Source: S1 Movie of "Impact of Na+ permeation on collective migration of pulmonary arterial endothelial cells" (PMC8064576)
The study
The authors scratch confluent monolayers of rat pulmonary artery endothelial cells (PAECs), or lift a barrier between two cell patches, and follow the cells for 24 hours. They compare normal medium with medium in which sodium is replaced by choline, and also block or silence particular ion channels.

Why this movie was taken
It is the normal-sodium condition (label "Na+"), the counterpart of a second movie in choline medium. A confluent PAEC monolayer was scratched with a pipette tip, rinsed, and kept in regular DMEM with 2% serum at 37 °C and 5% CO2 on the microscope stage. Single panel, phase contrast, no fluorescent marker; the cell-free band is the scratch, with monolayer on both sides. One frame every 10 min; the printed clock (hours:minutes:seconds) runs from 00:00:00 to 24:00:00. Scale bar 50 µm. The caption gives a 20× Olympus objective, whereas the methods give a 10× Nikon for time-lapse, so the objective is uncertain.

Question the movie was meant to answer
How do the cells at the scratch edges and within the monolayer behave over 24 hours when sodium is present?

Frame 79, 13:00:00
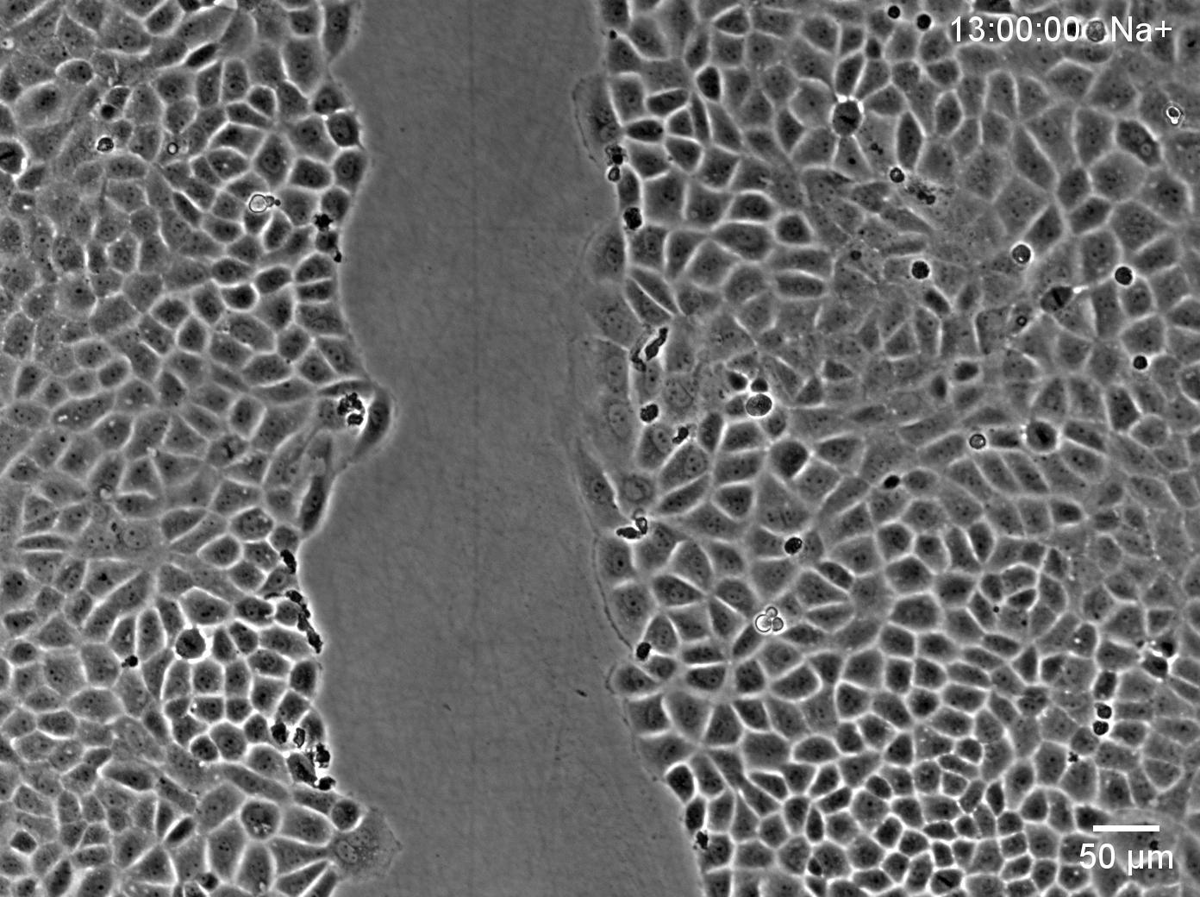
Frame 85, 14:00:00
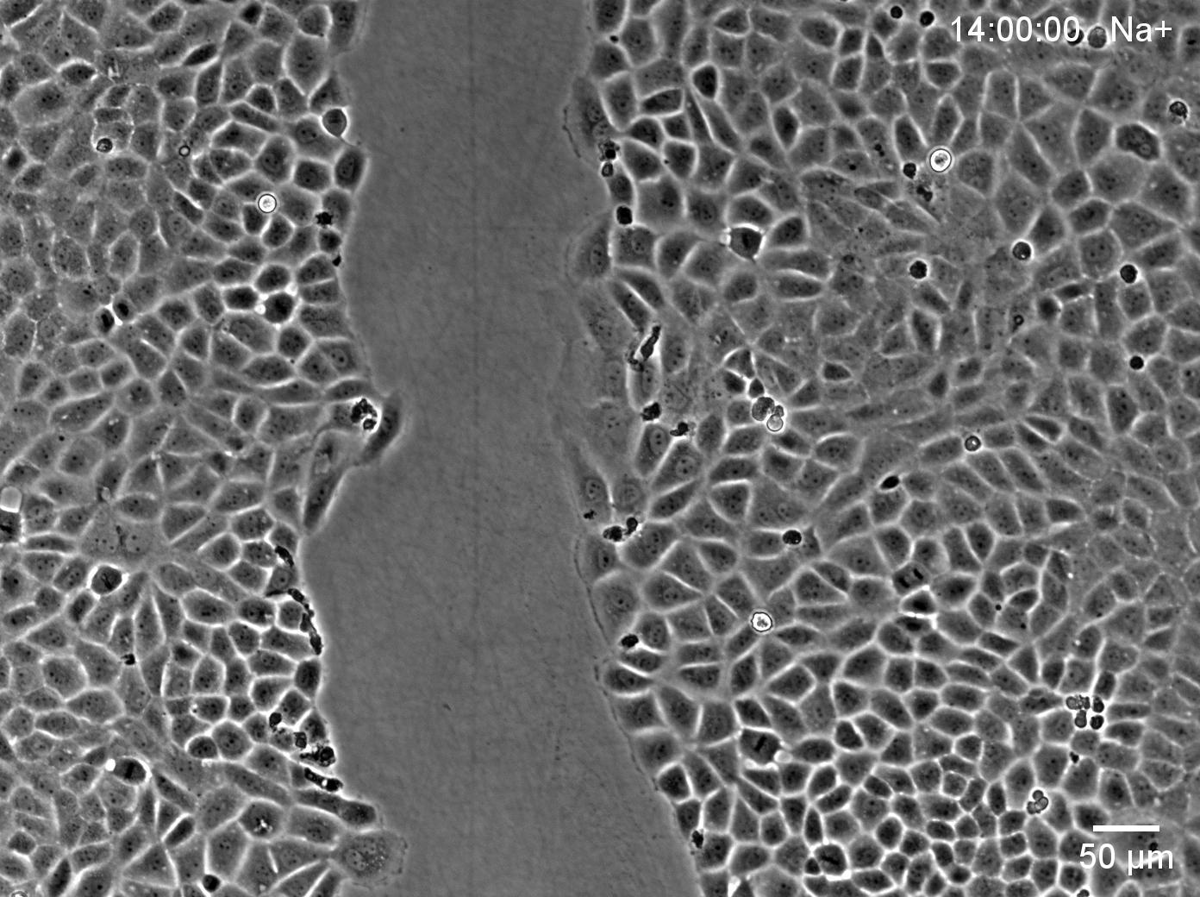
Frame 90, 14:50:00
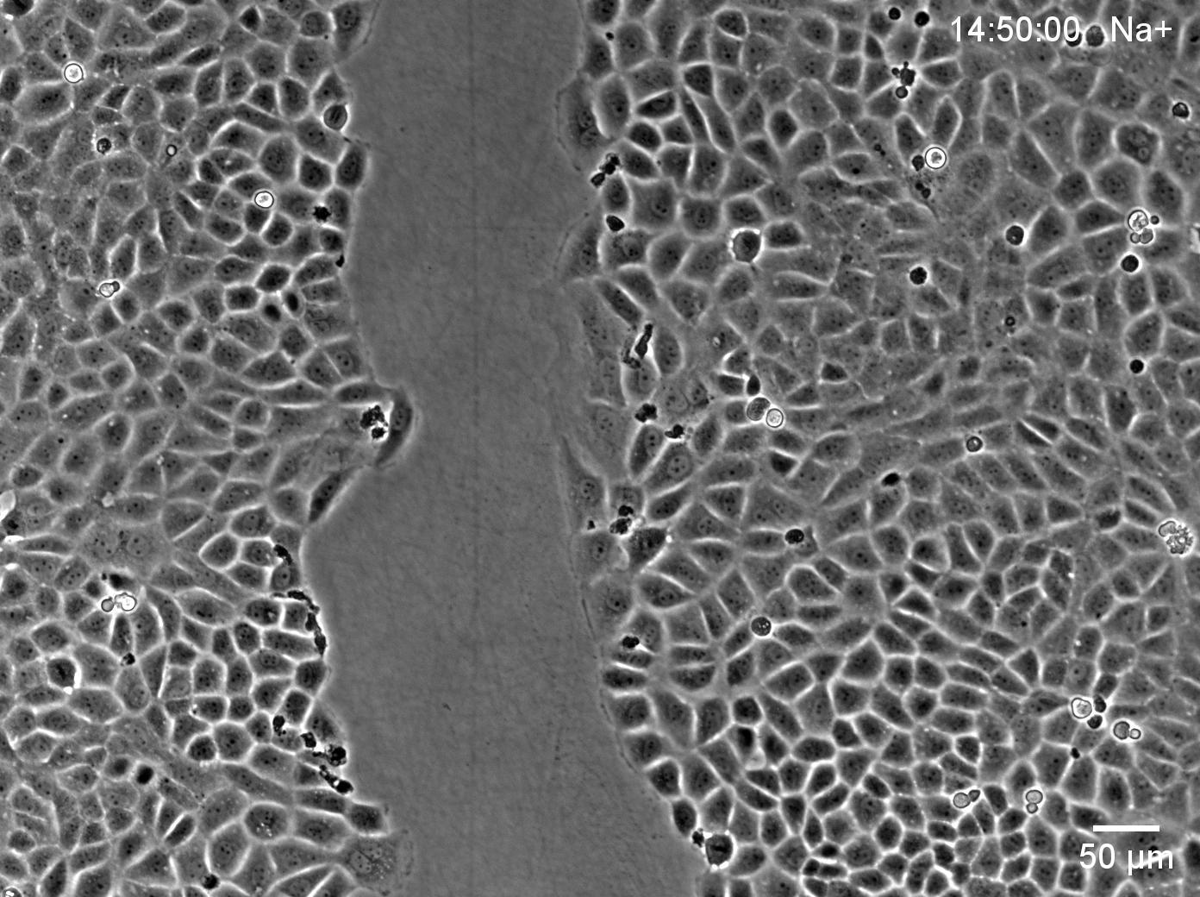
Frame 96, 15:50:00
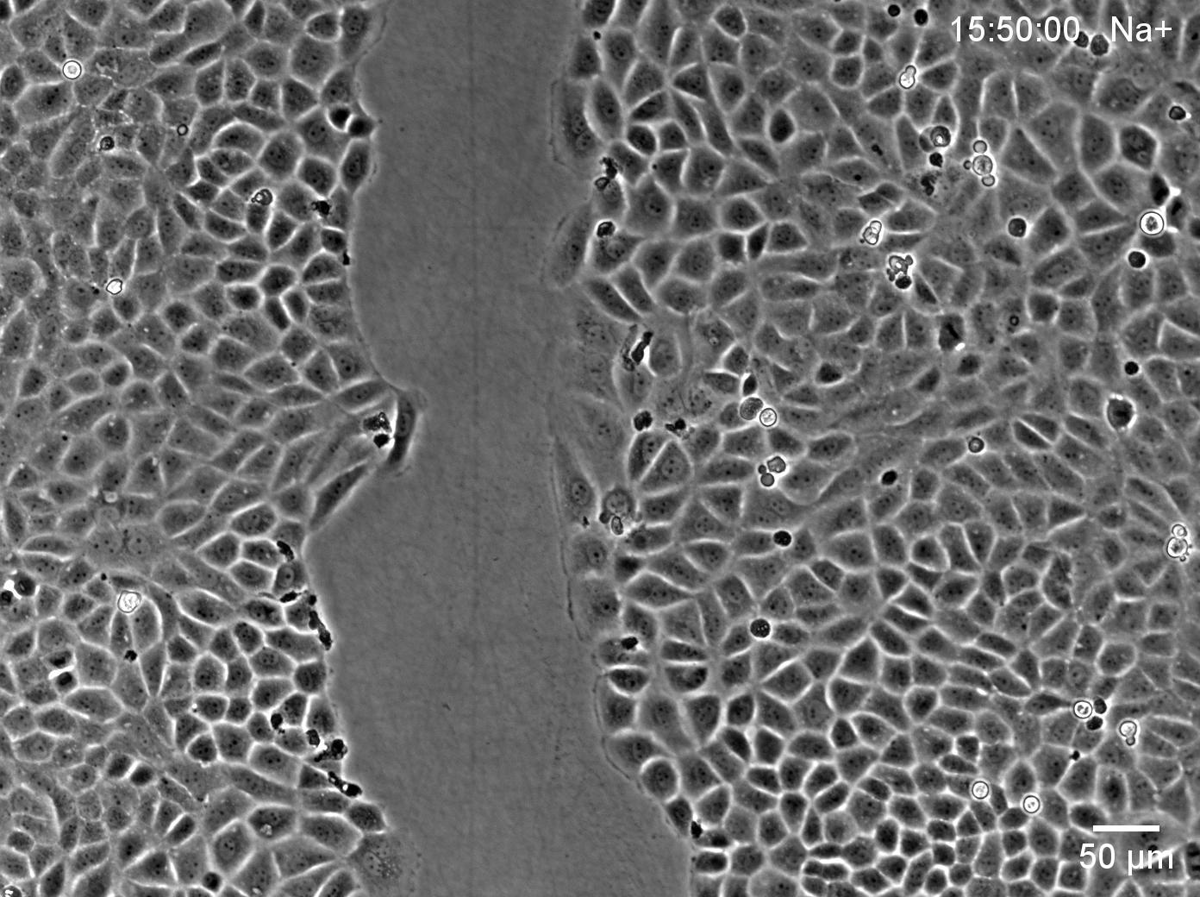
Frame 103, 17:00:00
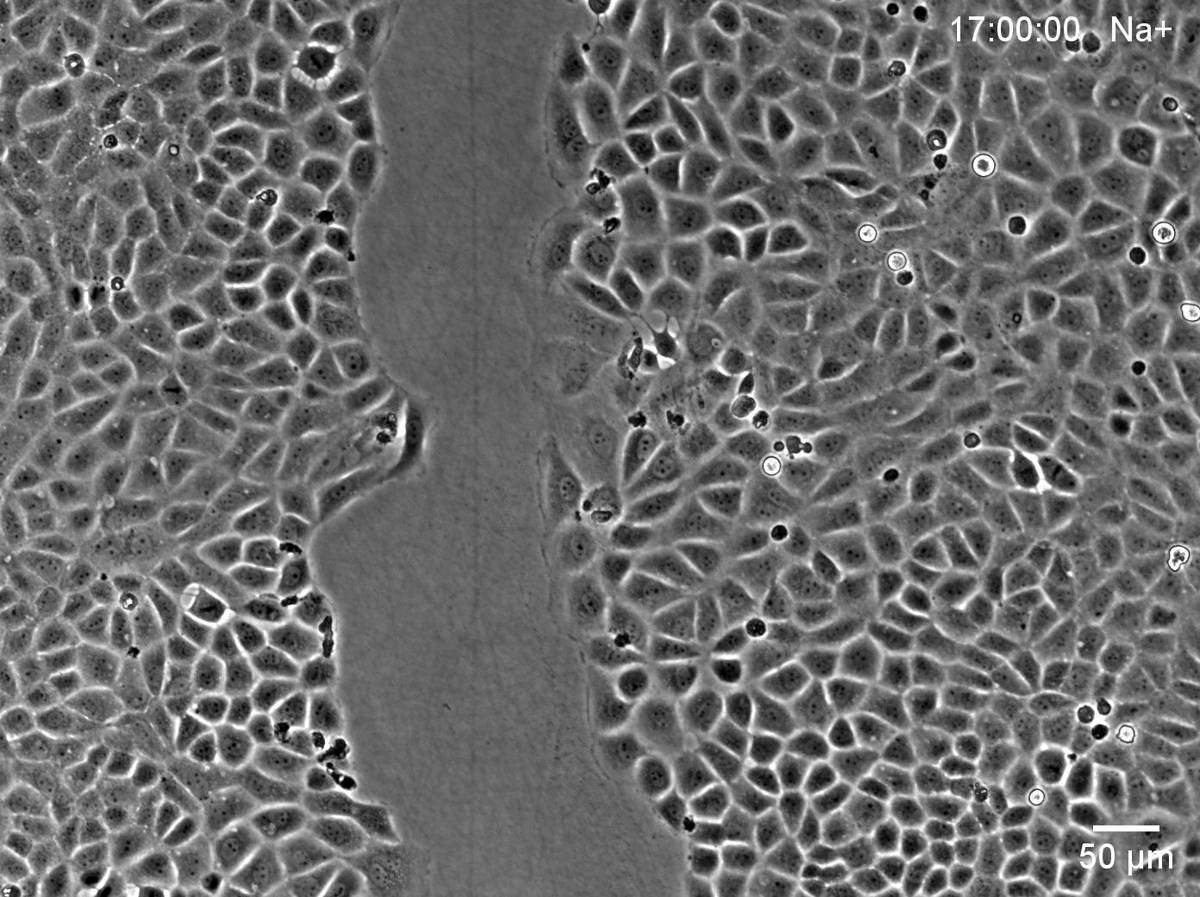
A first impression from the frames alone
Two successive deaths at the site of a recent division: both daughters may have died. Seen: a cell rounds by 13:00, is in anaphase at 13:40 and has daughters by 13:50. One dark, compact wedge-shaped cell remains there at 14:50-15:00. A cell at that spot fragments into dark blebs by 15:40. A second cell about one cell width away blebs at 16:50-17:00, and two bright spheres lie side by side by 18:20. The notes list the division and the deaths separately and link death to division only for the 19:20 pair. Inference: this could be a second case of post-mitotic death, here taking both sisters about 2 and 3 h after division. Mitotic error, DNA damage or failed re-adhesion would then feed some of the death in this sheet. Divisions and deaths are frequent, so chance overlap is a real alternative.

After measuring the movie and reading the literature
Both sister cells died after one division
In a scratched sheet of lung-artery lining cells, one cell divided normally and both of its daughters broke up two and three hours later; in only one other of 98 followed divisions were daughters seen to die, again both, so dividing is not shown to raise the risk of death and why sisters died together is untested.

What could not be done comes first: the choline movie could not be inspected for daughter deaths, and no test here separates inheritance from a shared neighbourhood.

The first reader suspected that two deaths behind the right-hand edge of the scratch were the two daughters of one division. They were. At 13:10 a rounded cell shows a metaphase plate, at 13:40 a clean anaphase, at 13:50 two daughters. I followed both in every 10-minute frame. The lower one spreads, darkens into the 'wedge', and bursts into blebs at 15:40. Its sister, paler and just above, looks healthy until 16:40 and bursts at 16:50. Their remains become two bright spheres side by side. The image is steady, so identity is secure.

Does division feed death in this sheet? The counts speak against the suggestion. I collected 104 divisions and 44 deaths. Of the 44 dying cells, 4 had divided in the previous four hours, against 5 of 44 living neighbours. Following 98 divisions forwards, 4 of 196 daughters died within four hours, where the background rate predicts about two.

What stands out is the pairing. The four dead daughters are two complete sister pairs: this one, and the 19:20 division whose daughters died after 60 and 80 minutes. In the other 96 divisions no daughter death was seen. About 0.01 such pairs would be expected by independent chance. Yet this is two pairs, both noticed before the census, and deaths also cluster among cells not known to be sisters: six of eight close death pairs.

Seen: normal mitotic timing and re-spreading, which argue against a gross mitotic fault or failed attachment. Untested: the cause. A predisposition inherited from the mother, in a sheet moved from 8% to 2% serum, is my preferred reading; a bad neighbourhood is the main rival, since a direct neighbour burst while the mother was in metaphase.

The paper text I searched does not describe this, yet Fig. 3B prints it. Its Na+ column appears to be this patch: at 800 min an arrow marks our mother cell's gap and the 'cell division' arrowhead points at corpses; at 1200 min the daughters' remains are visible, unmarked. Figs 1 and 2 stayed unopened.

Sisters sharing a death fate is known: in myoblasts kept in 2% serum, siblings died together more often than chance, at correlated times, and in colon cancer cells under cisplatin proximity did not explain it. Left as new is only a small endothelial example.

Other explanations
(1) Local environment or contagion, about 33%. For: the mother lay beside a corpse cluster and a direct neighbour burst at 13:20 during her metaphase; of 8 death pairs closer than 80 px and <=70 min apart, 6 are not the two sister pairs (kinship of those six before the traced window is unknown). Against: only one non-sister pair died within 45 px, and the pair's other neighbours were not seen to die in the crop up to 18:50.
(2) Mitotic error or prolonged mitosis, about 12% in the focal case. Against: normal timing and clean anaphase; but micronuclei or small missegregation cannot be seen in phase contrast. In the 19:20 pair the daughters stay small, dark and unequal, so an error is more plausible there. A different cell (x~1170, y~531) had a disordered mitosis at 08:10-09:10, and a flat cell at its place died at 14:40 (n=1).
(3) Failed re-adhesion, about 3%: the lower daughter had re-spread by 14:10 and the upper looked intact for about 3 h.
(4) Misidentified cells: excluded by 10-min tracking. Independent chance for both sisters, about 2% (0.011 pairs expected).
(5) Illumination damage or scratch stress may lie upstream of any of these; not testable without an unilluminated control.

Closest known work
Nearest, PMC3712004 (opened): C2 myoblasts in DMEM + 2% horse serum, 149 sister pairs, 73% concordant, 49% both die (40% expected by chance), sister time-to-death correlation 0.72 against 0.12 for random cells; shared micro-environment not excluded by its authors. Same: low serum, sisters die together and at related times after division. Differs: myoblasts with >60% death. What is left as new here is only the setting: two pairs in a wounded confluent endothelial sheet where death is rare.
PMC6299096 (opened): HCT116 colon cancer, sister apoptosis times correlate 0.64 under cisplatin, and unrelated cells at similar distance do not share fate to the same degree. Differs: drug-treated cancer line.
PMC3880260 (opened): lymphocyte tracking, sibling growth correlations; less close.
PMC4506520, PMC12550545 (abstracts only): post-mitotic apoptosis after missegregation or long mitosis; no gross error or delay is visible in the focal case.
PMC5520733 (abstract only): serum deprivation induces endothelial apoptosis.

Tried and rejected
Division as a general cause of death: not supported (4/44 vs 5/44; 4/196 against 2.1 expected); a modest excess up to the CI limit of 5.1% is not excluded. Mistaken identity: rejected by tracking. Prolonged mitosis in the focal mother: rejected (plate 13:10, anaphase 13:40). A single-daughter death in the other 96 divisions: none seen; strips 51, 54, 64 and 77 contain deaths of neighbours. Limits: divisions and deaths were picked by eye from automatic candidates and some were surely missed; strips were scored once by one observer; controls were not fully blinded because coordinates were printed; neighbour number was assumed. The choline strip view failed at the picture limit, so no claim is made there.

